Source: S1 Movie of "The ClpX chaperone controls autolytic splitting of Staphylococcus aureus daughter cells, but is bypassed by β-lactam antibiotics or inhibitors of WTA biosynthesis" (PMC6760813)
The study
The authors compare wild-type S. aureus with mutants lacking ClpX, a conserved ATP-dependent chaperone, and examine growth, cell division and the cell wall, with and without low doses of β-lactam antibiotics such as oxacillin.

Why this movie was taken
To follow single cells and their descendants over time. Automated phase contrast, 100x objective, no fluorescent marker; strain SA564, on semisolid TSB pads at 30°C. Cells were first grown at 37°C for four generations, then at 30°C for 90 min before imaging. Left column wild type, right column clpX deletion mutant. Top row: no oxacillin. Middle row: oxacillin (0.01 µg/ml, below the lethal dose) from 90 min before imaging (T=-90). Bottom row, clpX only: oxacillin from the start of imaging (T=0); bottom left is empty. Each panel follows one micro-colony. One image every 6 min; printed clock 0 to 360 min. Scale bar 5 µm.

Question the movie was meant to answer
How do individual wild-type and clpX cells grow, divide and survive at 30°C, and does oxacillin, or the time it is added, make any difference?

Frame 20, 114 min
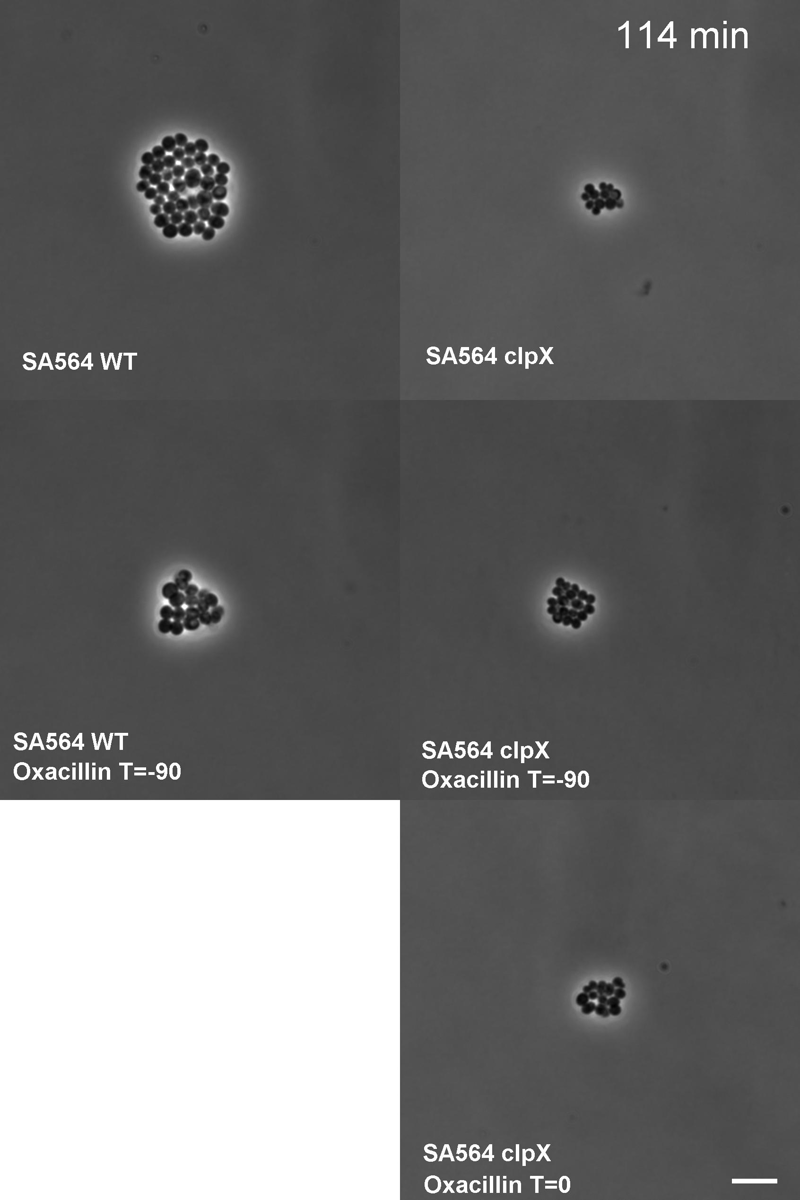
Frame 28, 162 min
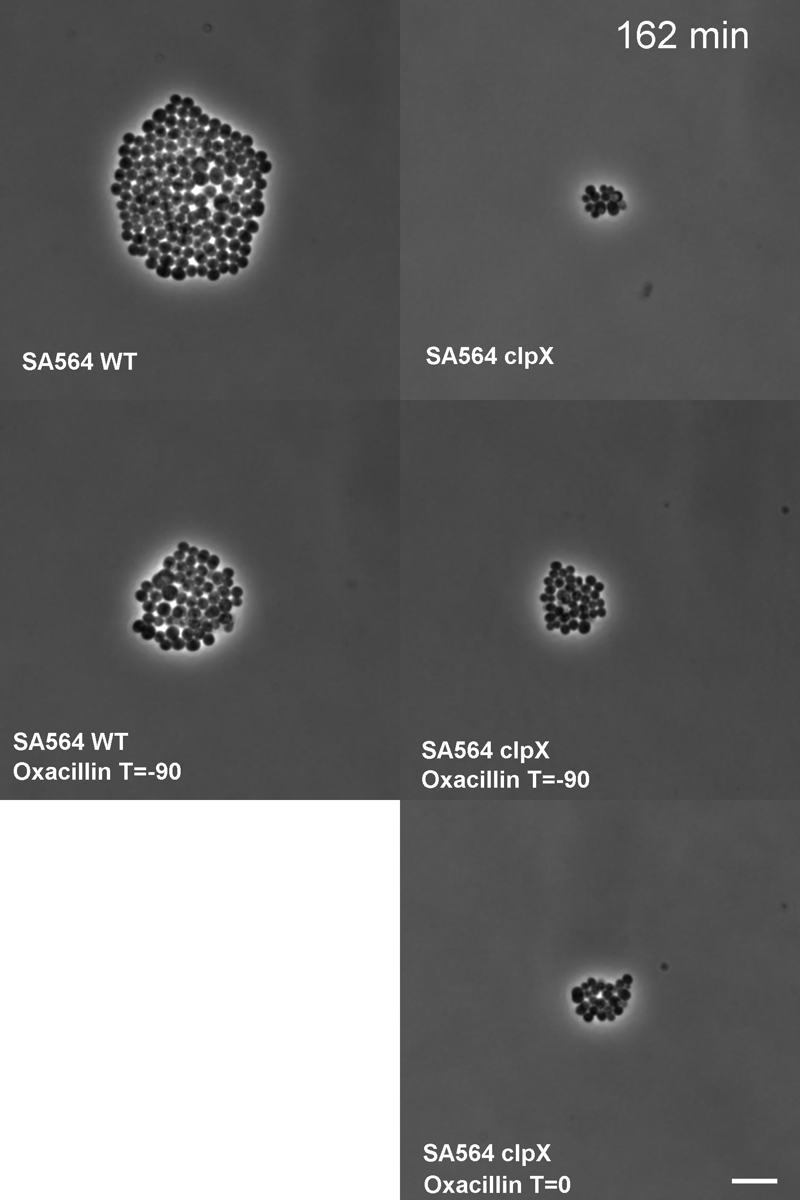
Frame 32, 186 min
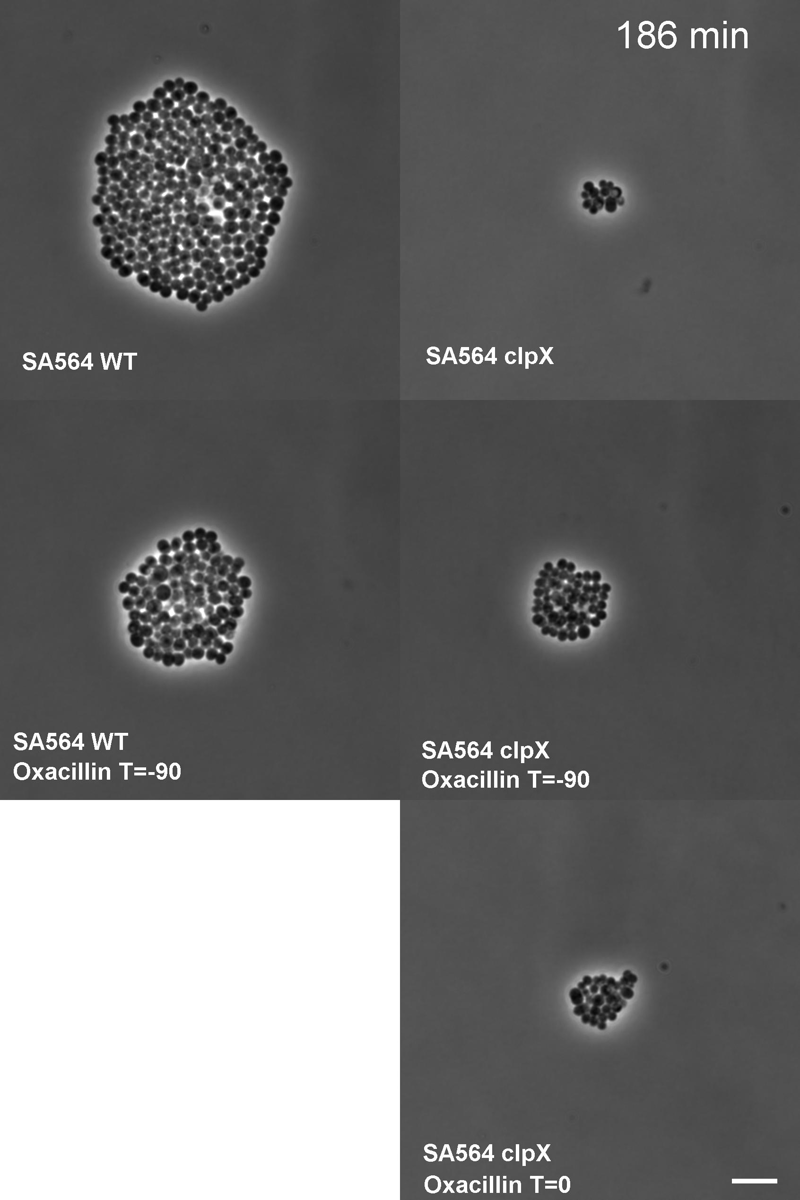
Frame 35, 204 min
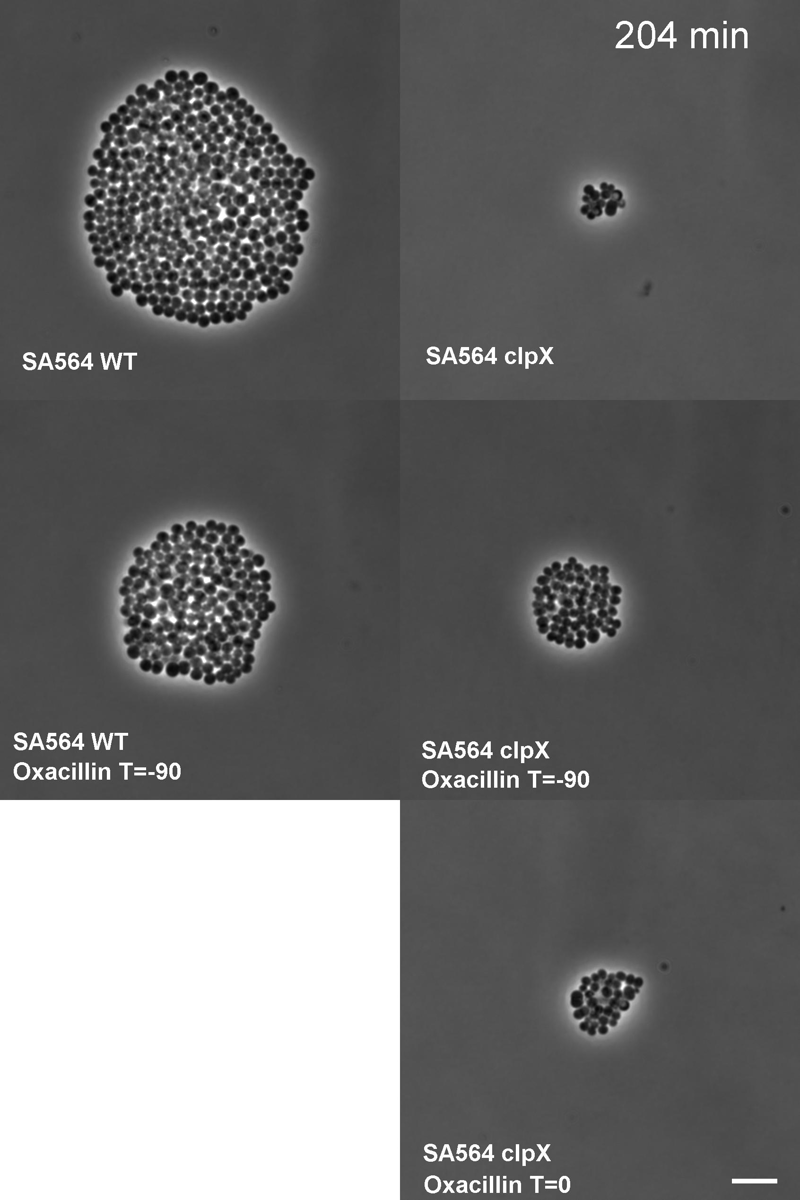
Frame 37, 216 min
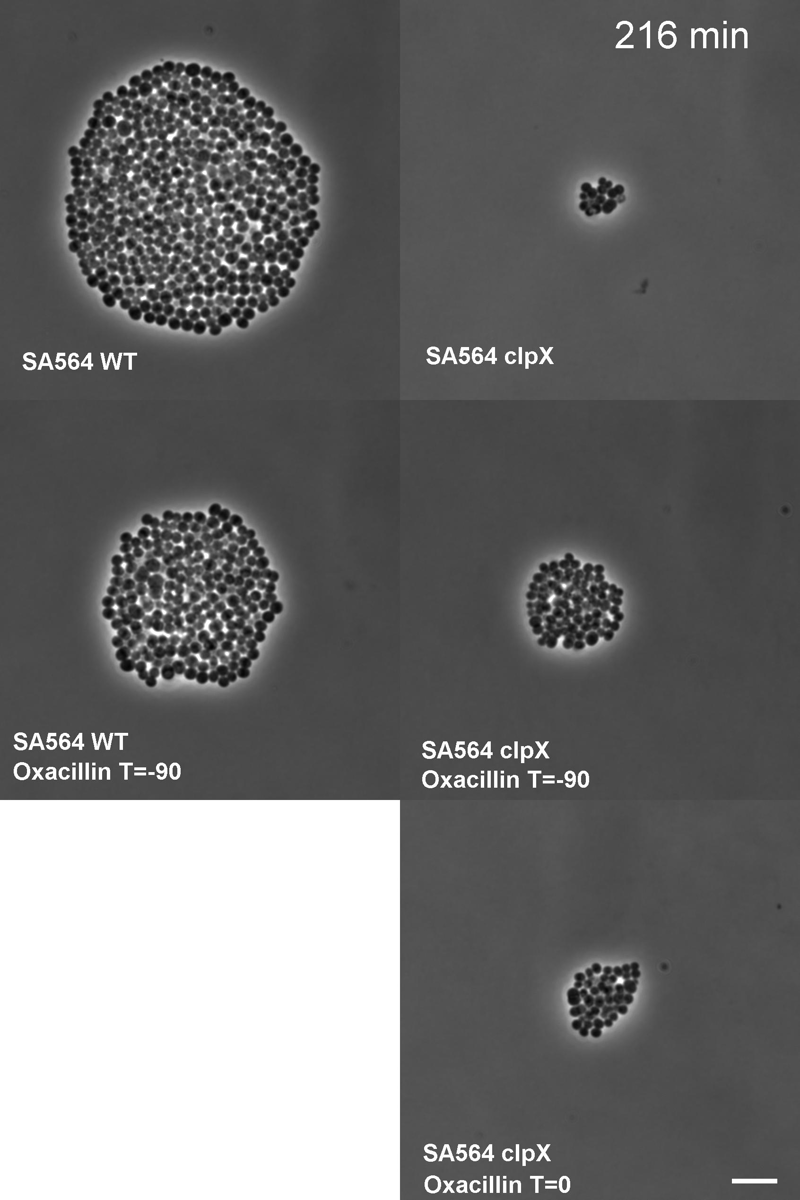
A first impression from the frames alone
Late oxacillin seems to rescue clpX gradually, with a lag of several hours. Seen: between about 114 and 204 min the late-drugged cluster adds only a few daughters per interval and lags the pretreated colony. From about 270 min its steps grow, and by 306-318 min its relative spread equals the pretreated colony's (about 1.17-fold in 12 min). Inference: β-lactam binding to penicillin-binding proteins should be fast, so a lag of hours suggests the benefit needs something to be diluted or replaced, such as excess splitting enzyme, septa that were already faulty, or stalled cells being outnumbered by healthy daughters. The last option needs no change in any single cell. The lag therefore distinguishes molecular rescue from selection within the lineage.

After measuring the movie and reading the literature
Late drug helps at once; no hours-long lag
In this movie a single colony of bacteria lacking ClpX that first met low-dose oxacillin at time zero grew as fast as a pretreated colony for about 80 to 95 minutes and only then fell behind by about one doubling, so the film does not show a rescue delayed by hours, and with one colony per condition the shortfall may be chance.

The first reader saw a clpX colony given oxacillin at time zero trail a pretreated one, then catch up, and inferred a rescue delayed by hours. Two tests that a causal claim needs, replicate colonies and full lineage trees, cannot be done with one colony per condition in crowded phase contrast. What can be measured does not support the lag.

Four cells become eight by about 30 minutes in both drugged colonies. Their areas stay within 4% to 72 minutes and 7% at 96, and an independent count gives 12 cells each at 90 minutes. The late-drugged colony then slows, doubling every 84 minutes against 46, and is about half the size by 190 minutes. That part of the observation stands. The later speed-up does not: area rises from 0.71 to 0.88 doublings per hour with an interval including zero, and counts show no rise at all, though they run low late. The quoted match at 306-318 minutes is one noisy step. The undrugged colony also speeds up late, so the shape does not require drug.

Some cells did stop. Of eight early cells in the late-drugged colony, five divided again, two never separated in the time followed, and one became ambiguous after about 150 minutes. In the pretreated colony seven of eight divided by about two hours and one was unclear. With so few cells this difference is not significant (p 0.20 or weaker). An area model with a non-growing part fits well, but the count data do not need it and subtracting three cells does not level the rate. Stalled cells being outnumbered is therefore possible, not shown. Why they stopped is untested.

Chance is as good an explanation of the shortfall. The paper's drugged colonies end at 351±175 cells, and 201 and 436 both fall within that. A marginal pad dose of 0.008 ug/ml is another option.

The source paper already states that time-zero cells start almost as fast as pretreated ones and that oxacillin acts almost immediately, and Fig 2B prints the smaller final number without comment. Searches found no lineage study of this timing. What remains is a small, unproven thread: whether late drug leaves already committed cells behind, answerable from the authors' 24 and 26 colonies.

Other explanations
1. Colony-to-colony variation, no timing effect (about 40%, equal to the best account). For: n=1 per condition; oxacillin colonies end at 351±175 cells, and 201 and 436 are both within one SD; the 8-cell fates do not differ significantly. Against: none of the available data can exclude it. 2. Gradual dilution or replacement of excess Sle1 or faulty septa in every branch (about 10%). For: sle1 inactivation rescues clpX and oxacillin lowers Sle1 (abstract). Against: fast first hour, later slowdown, mixed fates among sister branches, late rise without drug. 3. Marginal dose (about 8%). Pads held 0.008 ug/ml, pre-culture 0.01; bulk clpX doubles in 72 min at 0.0078 and 53 min at 0.016, near the two panels' 70 and 52 min. Pretreated cells may carry bound drug. Liquid and pad rates are not equivalent, so this is only suggestive. 4. Stacking artefact (about 2% as sole cause): affects footprint at 168-190 min, cannot make the printed twofold count gap. Suppressor mutant: no dominant sector seen, not tested.

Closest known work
Nearest: PMC6760813 (source, opened in passages). Same movie; already says late drug works almost immediately, that clpX cells arrest early without drug, and prints the smaller T=0 colony. Left over: the time at which this one colony falls behind and two to three non-dividing cells in it. Others: PMC12443321 (opened in passages): beta-lactams rescue cells lacking CxaR and lower Sle1; no drug-timing lineages in the passages read. PMC7187620 (opened; mainly abstract and introduction returned): high Sle1 speeds splitting, oxacillin lowers it. PMC8212132 (opened in passages): clpX growth rescue at 30°C as a 24 h screen. PMC12755775 (opened in passages): CxaR limits Sle1. Searches 17, 18, 19, 27, 30 returned no lineage study of drug timing in clpX cells.

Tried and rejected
Early version of this report made arrest-and-outgrowth the likely cause; lowered after the count analysis and the pretreated tracing. First peak count undercounted heavily, replaced by a check, still low late. Automatic area of the second stalled cell failed; left-edge cell merged with neighbours in frames 21 and 27. Constant-rate branching simulation with uniform random arrest reached the footprint late-minus-early difference (>=0.17) in only 1-4% of runs, which speaks against pure uniform division chance for the footprint dip, but it omits segmentation noise, stacking and early-only arrest. The undrugged panel has 8 cells, not 4, at time zero, so its curve is compared by rate only; its fates were not fully traced.

